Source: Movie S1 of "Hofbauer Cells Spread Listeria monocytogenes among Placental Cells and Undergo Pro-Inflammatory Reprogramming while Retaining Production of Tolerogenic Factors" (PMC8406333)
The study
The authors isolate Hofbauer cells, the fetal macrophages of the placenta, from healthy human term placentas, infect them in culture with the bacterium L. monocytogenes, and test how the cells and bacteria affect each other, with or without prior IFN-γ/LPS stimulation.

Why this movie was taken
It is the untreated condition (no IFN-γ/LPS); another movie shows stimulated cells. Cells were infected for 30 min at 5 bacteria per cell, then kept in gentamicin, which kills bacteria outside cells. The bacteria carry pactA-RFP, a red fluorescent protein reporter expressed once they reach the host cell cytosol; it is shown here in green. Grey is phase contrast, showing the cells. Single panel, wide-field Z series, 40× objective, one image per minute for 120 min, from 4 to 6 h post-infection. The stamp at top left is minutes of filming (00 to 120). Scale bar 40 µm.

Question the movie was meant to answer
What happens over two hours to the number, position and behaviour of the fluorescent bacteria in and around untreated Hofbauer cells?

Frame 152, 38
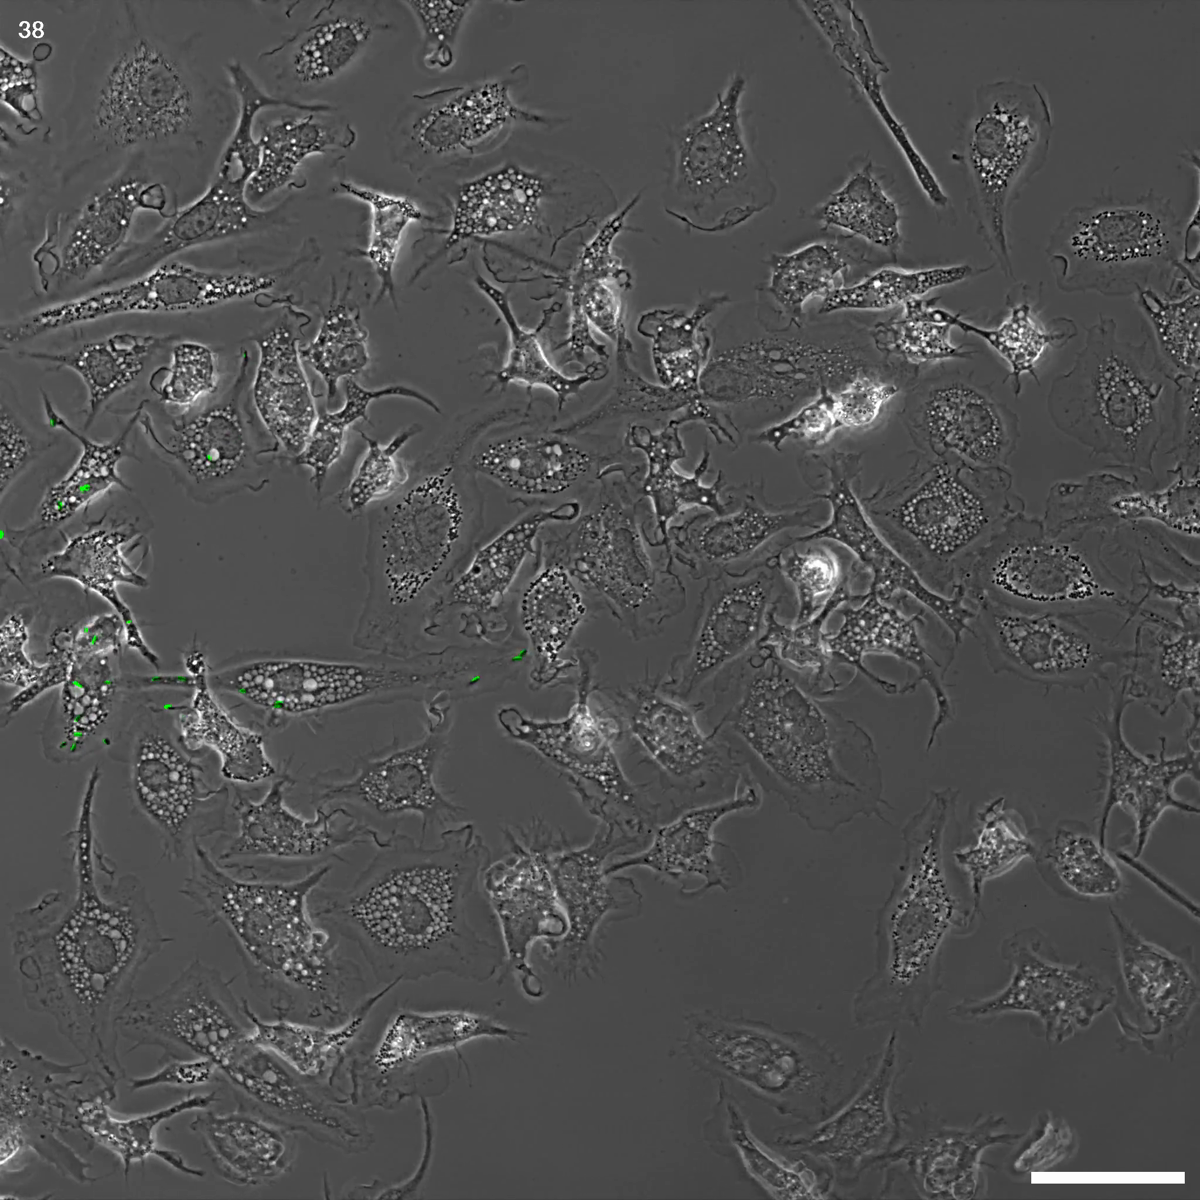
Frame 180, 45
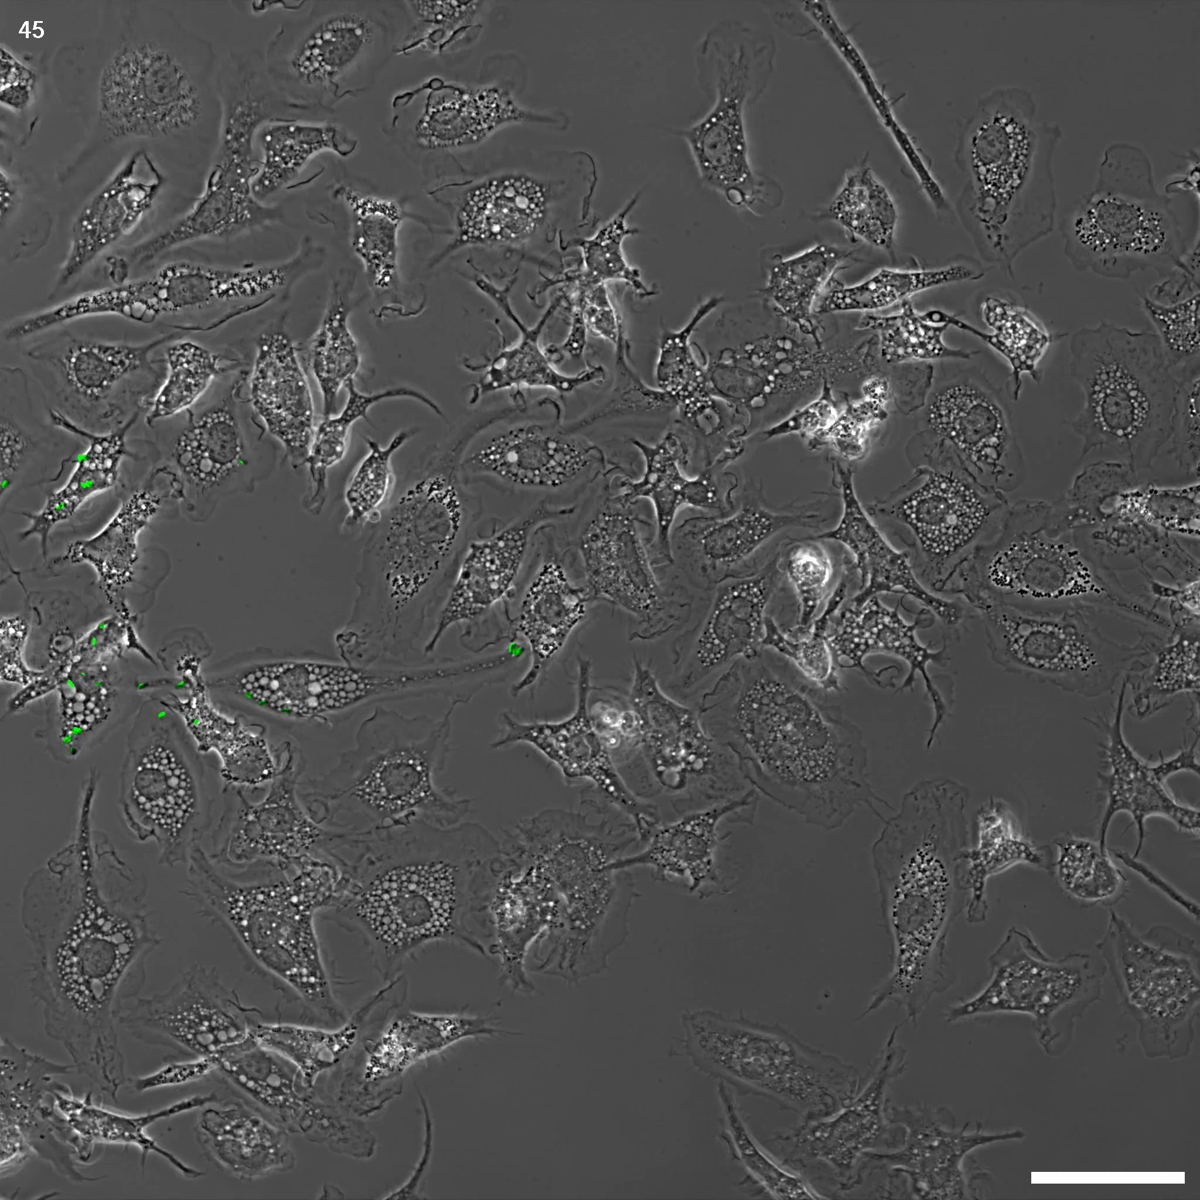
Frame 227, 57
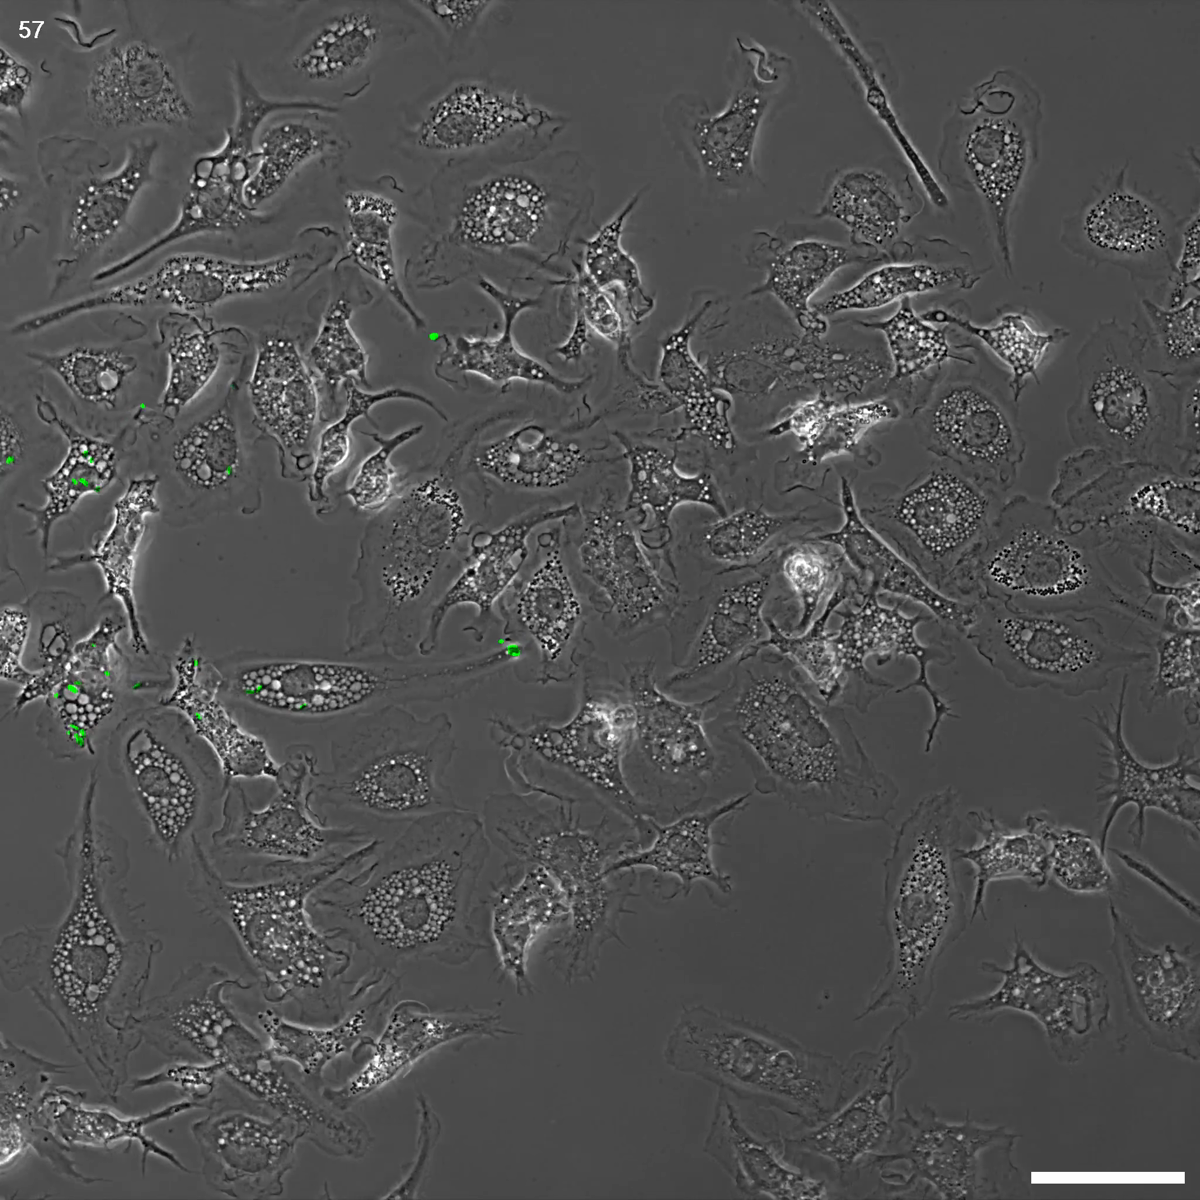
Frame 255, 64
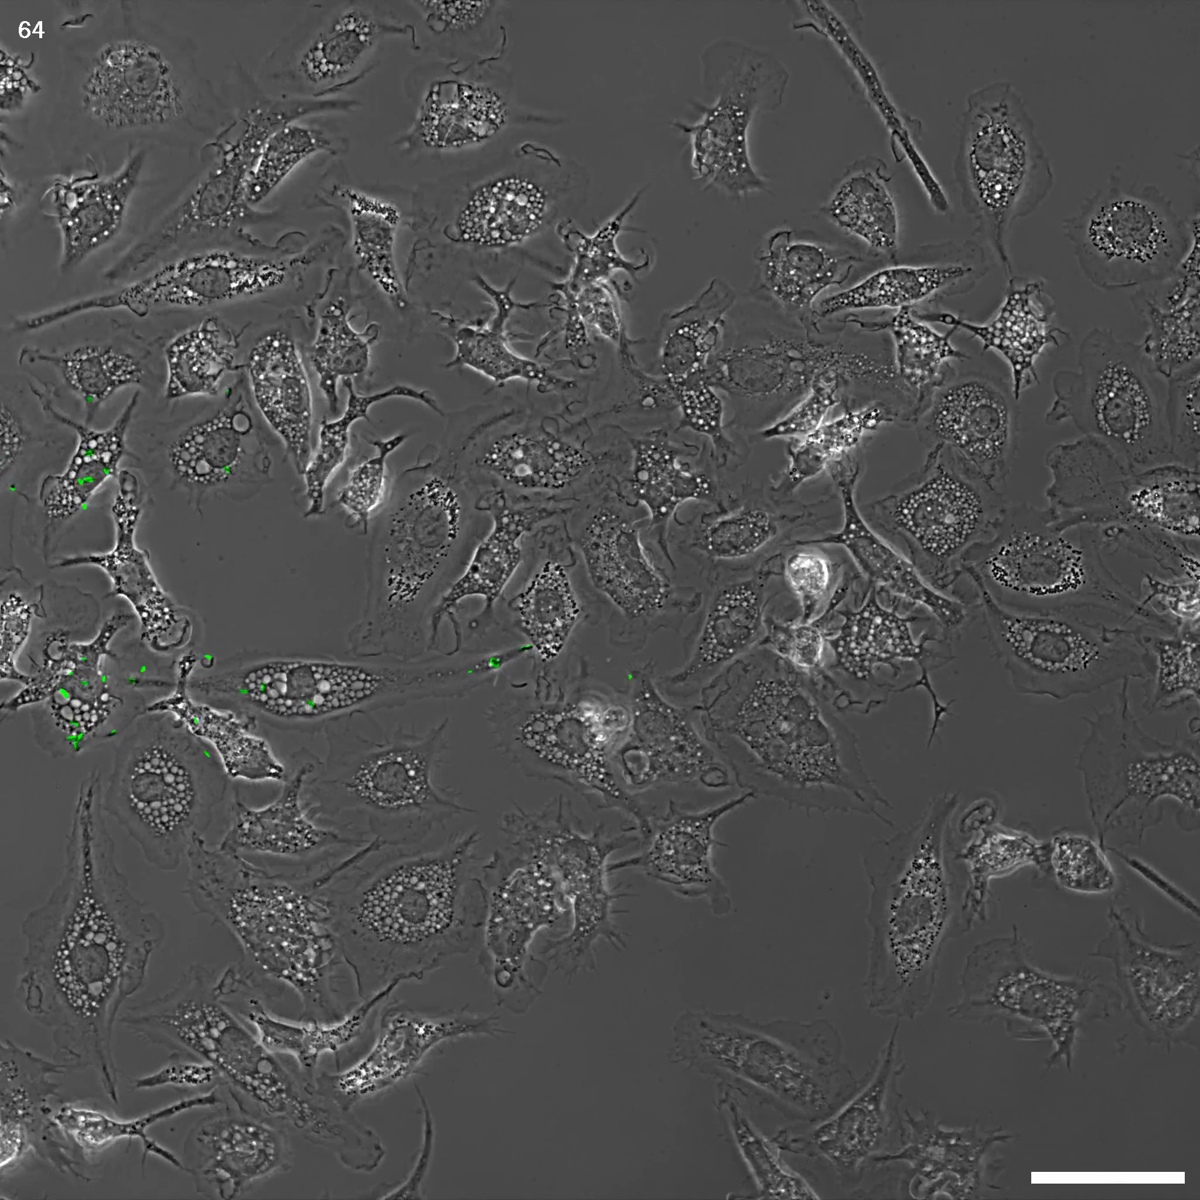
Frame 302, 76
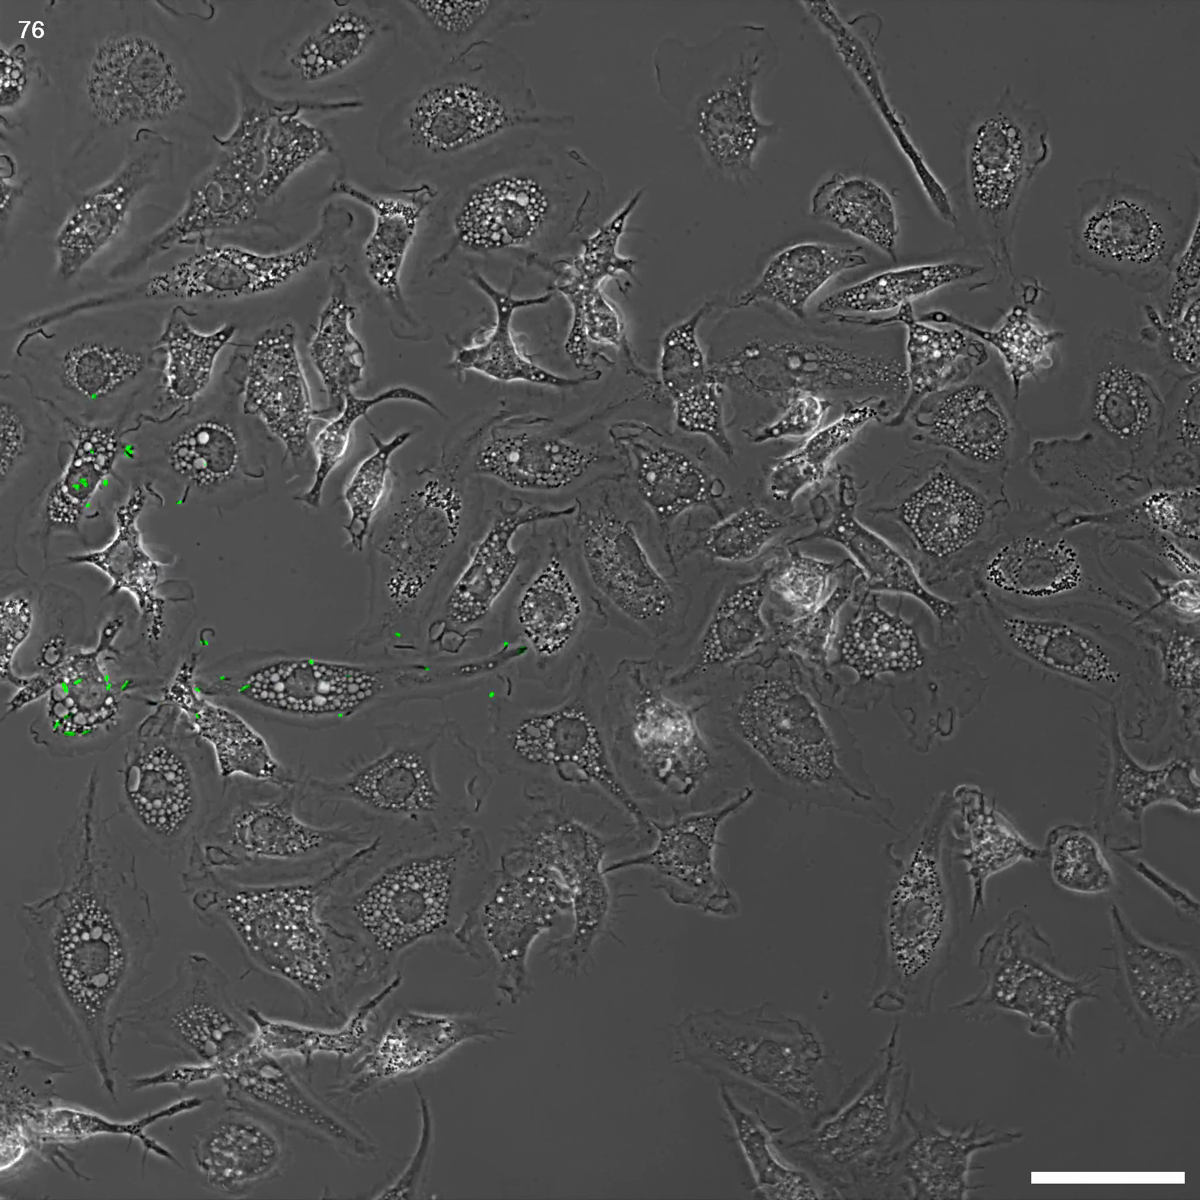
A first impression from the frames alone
A host process works as a reversible trap: bacteria queue at its tip for about 25 min, then reverse or break out sideways. Frames: from about 34 to 60 min successive rods run down the process and stall at its tip, which narrows to a knob. From 61 to 76 the cluster breaks up. Some rods run back toward the body and others leave sideways on dark, often curved strands. Established knowledge: actin-driven Listeria push on the plasma membrane to form protrusions. Inference: membrane tension or cortex resists exit until enough bacteria push together, or until a change in tip shape lowers the barrier. Release of several bacteria within a few minutes looks more like a threshold than independent escapes. It is one process in one cell.

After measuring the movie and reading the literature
Listeria jam at a macrophage tip, then scatter
In one infected placental macrophage (1 process), roughly five to seven Listeria packed into the end of a long arm over about 25 minutes and then left one or a few at a time over about 15 minutes, some back toward the cell body and some sideways; what held and freed them is untested.

What is seen, in 1 process of 1 cell in 1 of 2 movies: Listeria run along a long arm of an infected Hofbauer cell at about 4 µm/min and stop at its end, where median movement is 0.8 µm/min. The first settles around 32-35 min; the cluster reaches roughly 5-7 rod areas at 54 min. Meanwhile the end changes from a flat lamella to a narrow arm, and the pack rounds up between 54 and 60 min.

The first visible departure is at 56 min. By 70 min the pack has gone: rods have left upward, downward and to the right, two have moved forward into the tip, and some have run back toward the body. The pack was no longer at the tip when it dispersed: it slid about 11 µm backward while the tip stayed out and still held a rod.

What is untested: the cause. There is no membrane or actin label, no tension measurement, no ActA mutant movie and no raw Z series. The long wait before the first exit is unlikely under one constant escape rate if all rods must be out by 71 min (P 0.0003-0.010), but at a low rate without that condition P reaches 0.10.

Several measurements went against a special trap. Lasting packs of three or more rods occur 11 times in the two movies, and only this 1 is clearly at a process tip. Single long stalls are common. The width of the arm's dark core did not change across the release, and later rods left the tip with no round knob, so my earlier idea that tip shape triggers release is weakened and I have lowered it.

The first reader's threshold, enough bacteria pushing together, does not fit either. Departures were spread over about 14 min, three rods stayed packed in the middle of it, paired drops are what independent exits often give, and in the stimulated-cell movie one lone rod made its own protrusion in minutes. A change in bacterial tails remains a rival: strands were scored beside 0 of 22 rods before release and 34 of 118 after, but just after release the score does not beat random points.

The paper printed one frame of this break-up as the Fig. 4A inset to show comet tails and describes motility and protrusions only. Ricochet from cell edges, long holds in protrusions and cortical tension opposing them are known in epithelial cells. What remains is the time course of a single jam, an example of known behaviour worth checking in many labelled processes.

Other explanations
1) Number threshold, bacteria pushing together (about 0.07). For: first exit follows the peak of 5-7 rods by about 2 min; two drops of 2-3 rods. Against: departures spread over min 56-70; about 3 rods stay packed at 61-69; later departures with 2-3 rods or fewer; in S2 one lone rod makes its own protrusion in min 15-19. Seven independent exits give two or more minutes with at least 2 exits in 26-46% of simulations.
2) Change in bacterial motor state or tail (about 0.25). For: dark strands scored beside 0 of 22 single rods at min 34-56 against 34 of 118 at 62-90 (P = 0.002); many stalls away from tips. Against: at 62-72 the score does not beat random points (8 v 4 of 37, P = 0.34), only at 72-90 (26 v 11 of 81, P = 0.008); the rods had just run in at about 4 µm/min.
3) Contact with or uptake by the neighbour holds, then frees them (about 0.1). For: tip touches it; lower cell's lamella nears the process at min 58-63. Against: departures in several directions, including back.
4) Shape switch of the tip triggers release (about 0.05). For: pack rounds up at min 55-60, around the first exit. Against: core width unchanged; second release without knob; the round knob still held about 3 rods until 69.
5) Artefact (about 0.03): repeats handled; drift only a few px to min 80.

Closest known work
Nearest: PMC6363384 (passages opened): cites Robbins 1999 for Listeria ricocheting off MDCK boundaries and about 45 min for protrusion uptake, and shows long pioneer protrusions. Same: turning back at an edge, long protrusions. Differs: epithelial monolayer, no group jam in the passages read.
PMC12421892 (passages opened): rods spend about 45-66 min in a protrusion. Same: long hold at the membrane. Differs: donor-to-recipient transfer.
PMC3930863 and PMC3728924 (passages opened): cortical tension opposes protrusions; InlC relieves it. Same: proposed barrier. Differs: polarized epithelial junctions.
PMC8406333 (source, opened): one still of this event.
Left as new: only the time course of one several-rod jam and dispersal in one macrophage process. Searches found no direct match but cover titles and abstracts only.

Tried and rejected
Number threshold: later departures with 2-3 rods or fewer, staggered exits. Synchronous burst: not separable from independent exits. Shape switch: core width unchanged across release. Late first exit: significant only if all rods must leave by min 71 or if the escape rate is not low. Tip as a special packing site: 1 of 11 lasting packs. Tail onset: against random points not significant at 62-72. Cell-free space versus lamella at exit sites: not settled for every exit. Linking at 1 min is unreliable for fast rods, so departures were read by eye and from detections.

